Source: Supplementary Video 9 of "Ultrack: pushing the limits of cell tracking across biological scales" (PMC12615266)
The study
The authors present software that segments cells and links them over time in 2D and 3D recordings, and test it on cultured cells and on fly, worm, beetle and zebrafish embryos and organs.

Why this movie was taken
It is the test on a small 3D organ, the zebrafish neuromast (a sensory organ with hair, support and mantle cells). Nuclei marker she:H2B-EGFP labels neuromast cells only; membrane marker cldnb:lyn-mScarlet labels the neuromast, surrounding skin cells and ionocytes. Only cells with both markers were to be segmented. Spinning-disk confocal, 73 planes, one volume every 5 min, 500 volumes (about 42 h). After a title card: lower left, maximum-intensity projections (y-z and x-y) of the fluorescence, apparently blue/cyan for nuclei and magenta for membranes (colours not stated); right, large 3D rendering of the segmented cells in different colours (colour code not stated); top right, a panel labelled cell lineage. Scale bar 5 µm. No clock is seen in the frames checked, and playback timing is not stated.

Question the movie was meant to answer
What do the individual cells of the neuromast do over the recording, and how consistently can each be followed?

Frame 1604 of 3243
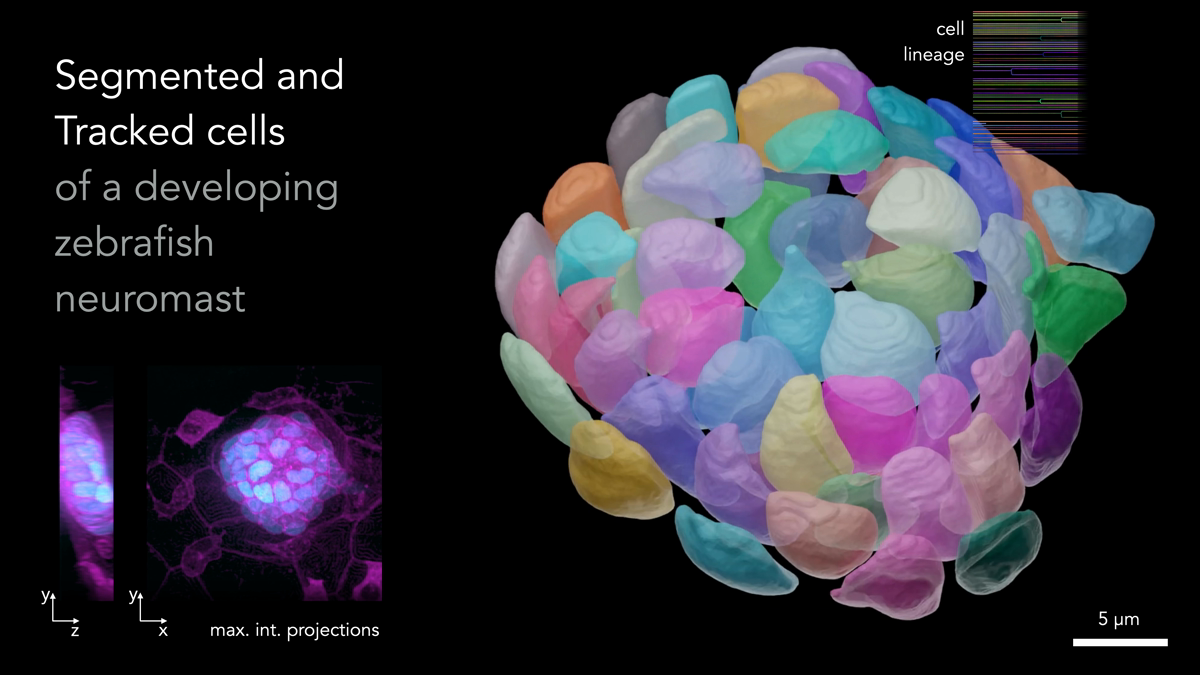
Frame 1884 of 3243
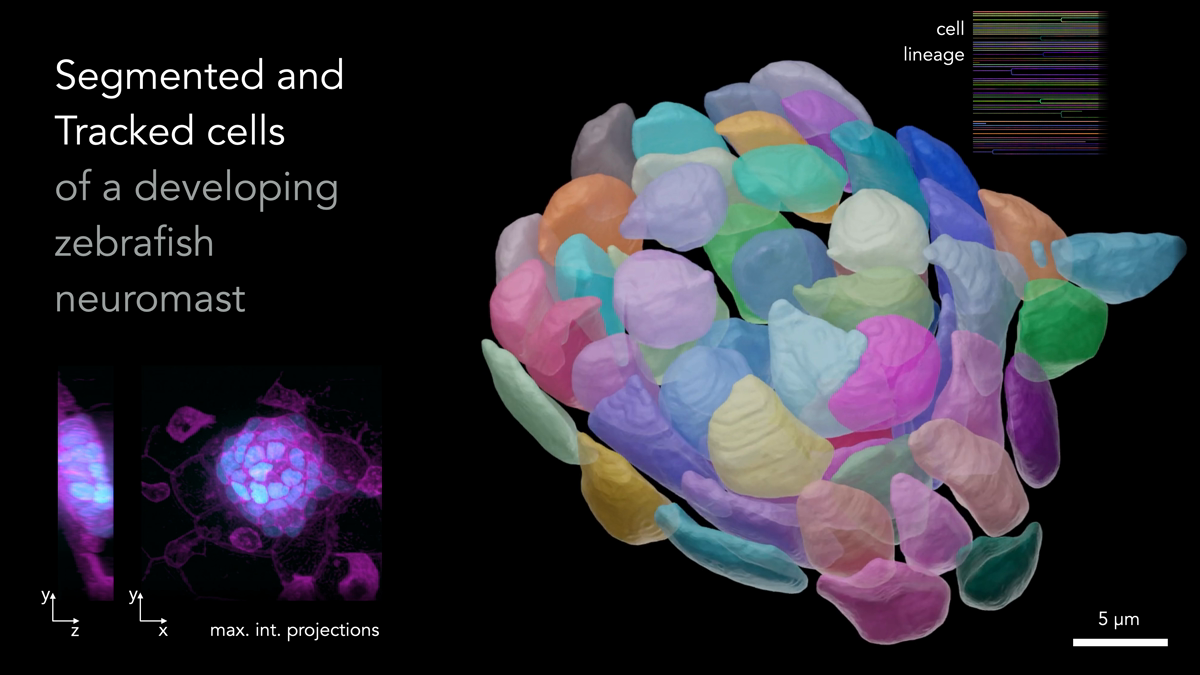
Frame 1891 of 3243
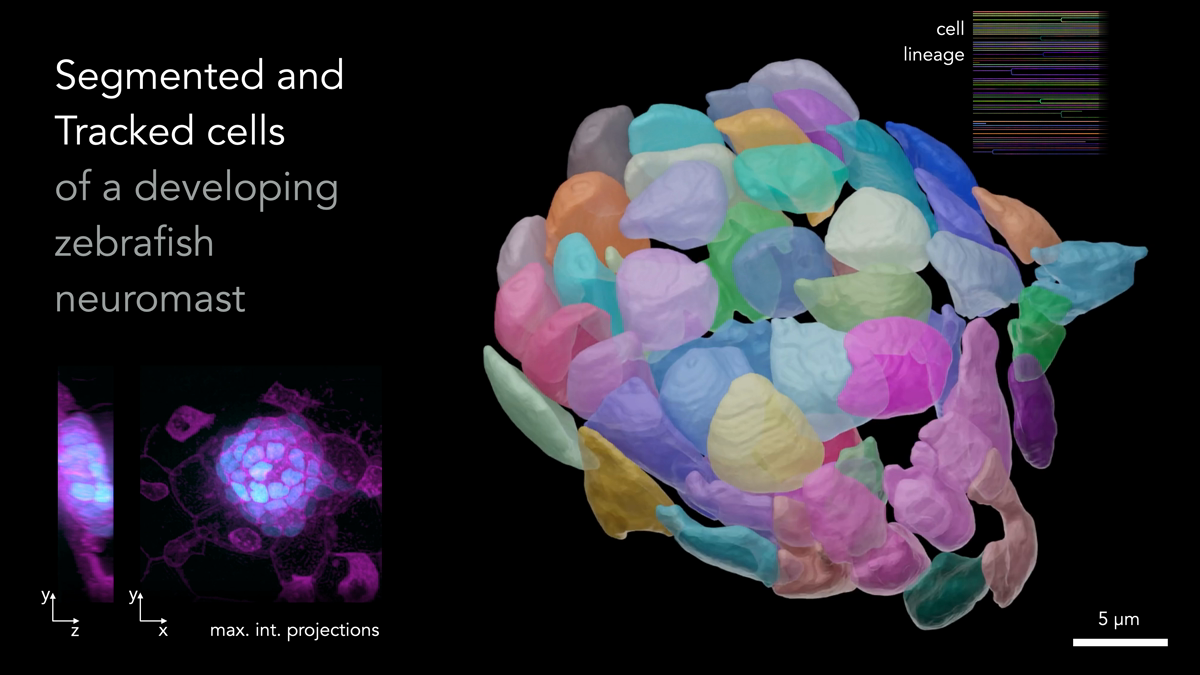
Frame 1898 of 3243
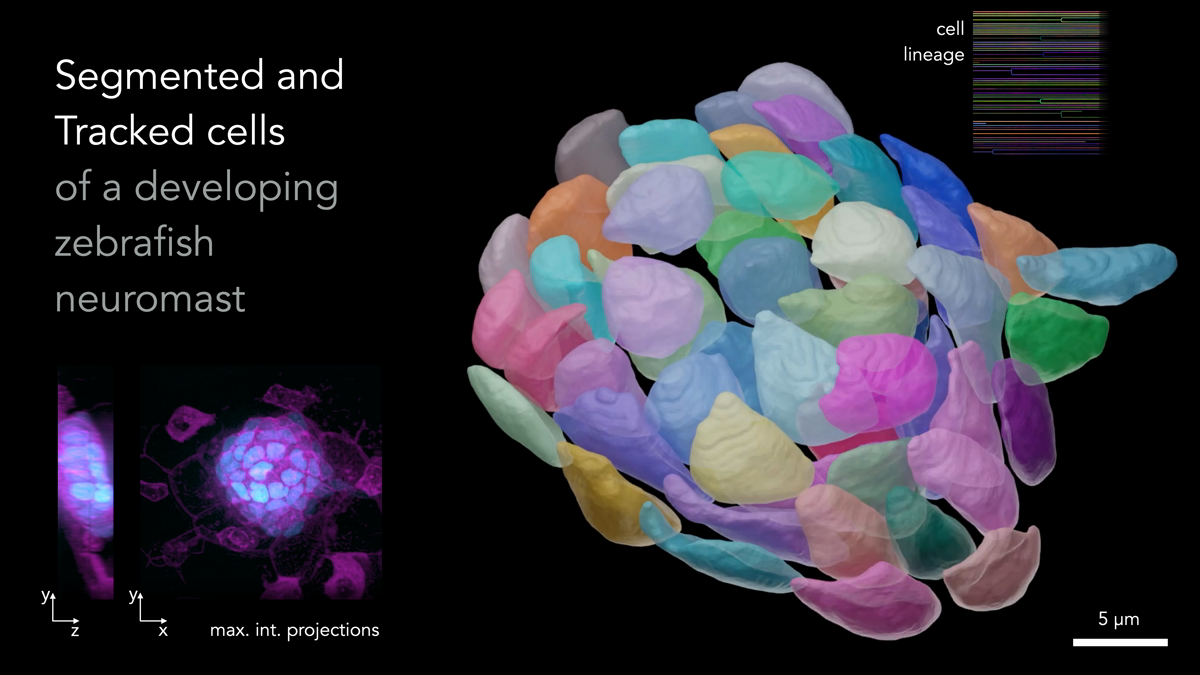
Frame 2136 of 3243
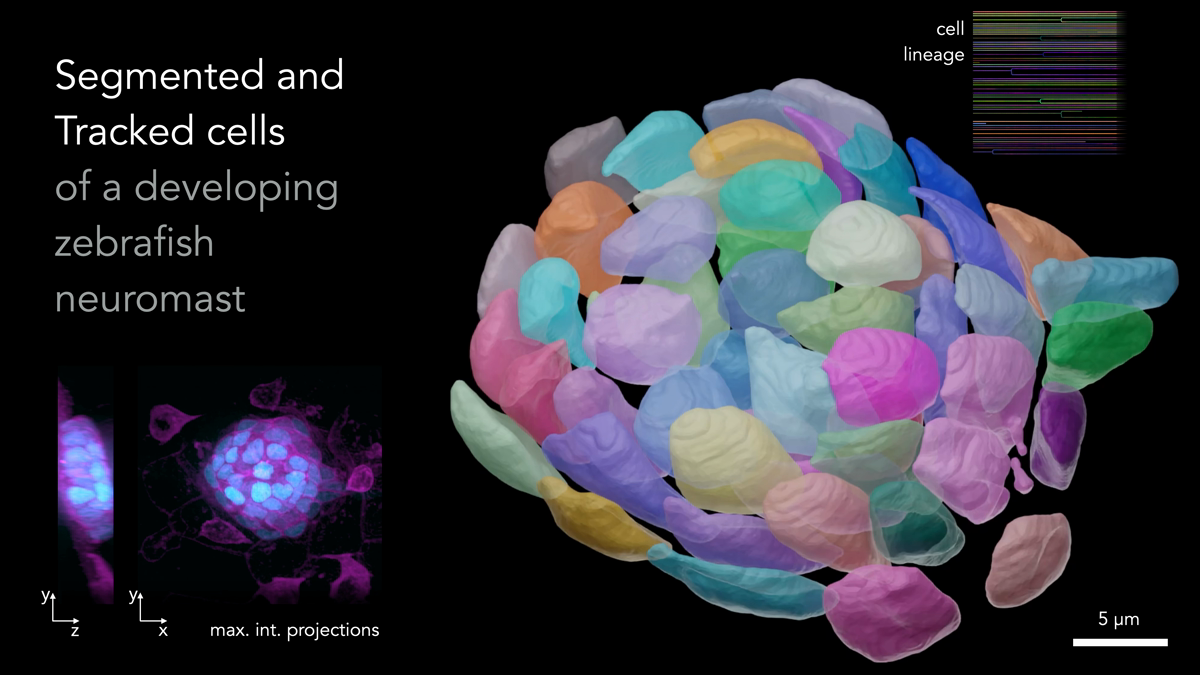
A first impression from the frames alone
Transient membrane-lined space without bright nuclei opens in the core and bends nearby nuclei. Seen: a region lacking bright H2B-EGFP opens, neighbouring nuclei bend and stretch around it, lyn-mScarlet outlines rounded compartments inside, and it largely closes within about an hour. Known: skin-derived ionocyte pairs invade neuromasts (PMC11528218), and skin cells lack this nuclear marker. Inference: unlabelled cells may have pushed through or settled here. A lumen, an extruding cell, a swollen cell body or a depth change would look similar. The approach of invading cells was not seen. Segmentation requires both markers, so such cells would appear in the rendering only as a gap.

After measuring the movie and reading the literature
Unlabelled cell apparently clears a dying neuromast cell
Once in this movie, for about 45 minutes, a cell-sized body with no fluorescent nucleus moves through a zebrafish sensory organ and presses on its neighbours as a tracked cell is lost; it looks more like a macrophage clearing a dead cell than a skin ionocyte moving in, but no marker identifies it.

What cannot be tested comes first. There is one event, in one neuromast, in one movie. No macrophage marker, all-nuclei dye or raw stack was available, so the identity of the body described below is inferred.

The first reader saw a space without bright nuclei open in the core of a zebrafish neuromast and suggested that unlabelled skin-derived cells had entered. The space is real. Its area climbs from a baseline of about 170-330 px to 877 px and is back to baseline within about 45 minutes. While clearly enlarged it shifts about 17 px, roughly 5 um, towards the left edge relative to the organ. Nearby nuclei are squeezed into wedges and notches, then mostly recover. The 3D rendering shows a black hole at the corresponding place and time. Over 494 volumes, six excursions pass the same threshold and only this one lasts more than two volumes. Those I inspected show no comparable travelling void, though the late movie has equally large dark areas on a raised baseline.

The movie also shows cell loss here. A long-followed central cell, cyan in the rendering, is last seen at frame 1729, t=258, and a track ends then; another ends near t=250 but may be a tracking error. Loss and void are not tied in general: at most 2 of 5 track ends come with one. Organ area dips after the event, but it recovers and dips as much elsewhere, so I do not use it.

I then opened the paper. Figure 6c uses this event as its example of 'death'. At t=258 a large smooth-edged body, dark in both channels, abuts and partly cups the dying cell. At t=260 the cell is gone and the body fills its place. At t=266 the tissue has closed. This is therefore not a projection or tilt effect. The text passages returned report death but not the dark body.

A moving, temporary, unlabelled body meeting a dying cell fits a phagocyte, most likely a macrophage. The nearest paper I opened shows macrophages beside uninjured neuromasts that enter and engulf dying hair cells after drug injury (PMC7820375). Ionocyte precursors come as pairs, settle, and are visible in a cldnb membrane line (PMC11528218), so that reading fits poorly but is not excluded. A fluid space left by the dead cell is the main rival.

What is left as new is one live record, in an organ with no stated injury, of neighbours deforming and the gap closing. It also warns that tracking only doubly labelled cells renders such a body as empty space. Repeating the imaging with an mpeg1 reporter would decide it.

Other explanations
1. Fluid-filled space or collapse left by dead cells, about 0.17. For: opens as 1-2 tracks end, interior dark in both channels. Against: the dark body is already beside the still-outlined dying cell at t=258, exceeds that cell in size, shifts and indents nuclei.
2. Swelling necrotic cell, about 0.07. For: size, darkness, contact; could be the cell whose track ended near t=250. Against: movement to the far edge, then closure.
3. Skin-derived ionocyte progenitors (first reader), about 0.06. For: they lack she:H2B-EGFP and invasion of neuromasts is known. Against: published pairs settle and are seen in a cldnb membrane line; this body is dark in membrane label, apparently single, and gone within an hour. Not excluded outright: no reporter, and an aborted entry is possible.
4. Neutrophil or Langerhans-type cell: not separable from a macrophage; part of the 0.65.
5. Tilt, focus or display artefact, about 0.02. Against: smooth rise and fall, and presence in projection, segmentation and single planes.
6. Mitotic rounding, about 0.03 with other causes: no condensed plate, and no division in the lineage panel then.

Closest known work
PMC7820375 (opened, passages), nearest: macrophages beside zebrafish neuromasts enter and phagocytose dying hair cells. Same: entry, contact, tens of minutes. Different: neomycin injury, labelled macrophages, fixed samples in the figures read. Left as new here: no stated injury, live 5-min volumes, deformation of living neighbours and resealing, but without a macrophage marker.
PMC11528218 (opened, passages): skin-derived ionocyte pairs invade neuromasts. Same: cells lacking the neuromast nuclear marker enter. Different: pairs that settle, visible in cldnb:lyn-EGFP fish.
PMC9285731 (abstract only): macrophages crawling along the lateral line after neuromast ablation.
PMC10110399 (abstract only): Langerhans cells engulf axon debris in adult skin.

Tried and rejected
First whole-movie dark-core scan used a moving threshold and did not isolate the event cleanly; repeated with the event measure over 494 volumes and the other peaks inspected. Organ shrinkage as evidence of cell loss: withdrawn, since area recovers and a larger-than-matching drop is seen near t=188 without a void. Void at every track end: not so, at most 2 of 5. Nuclear solidity: merged nuclei, discarded. Matching the t=250 ending to a rendered cell: unresolved; the panel suggests a daughter born near t=203, the colours suggest the hot-pink cell. y-z projection: too overlapped. A division sheet gave no picture. Literature on spontaneous macrophage entry: no direct hit.

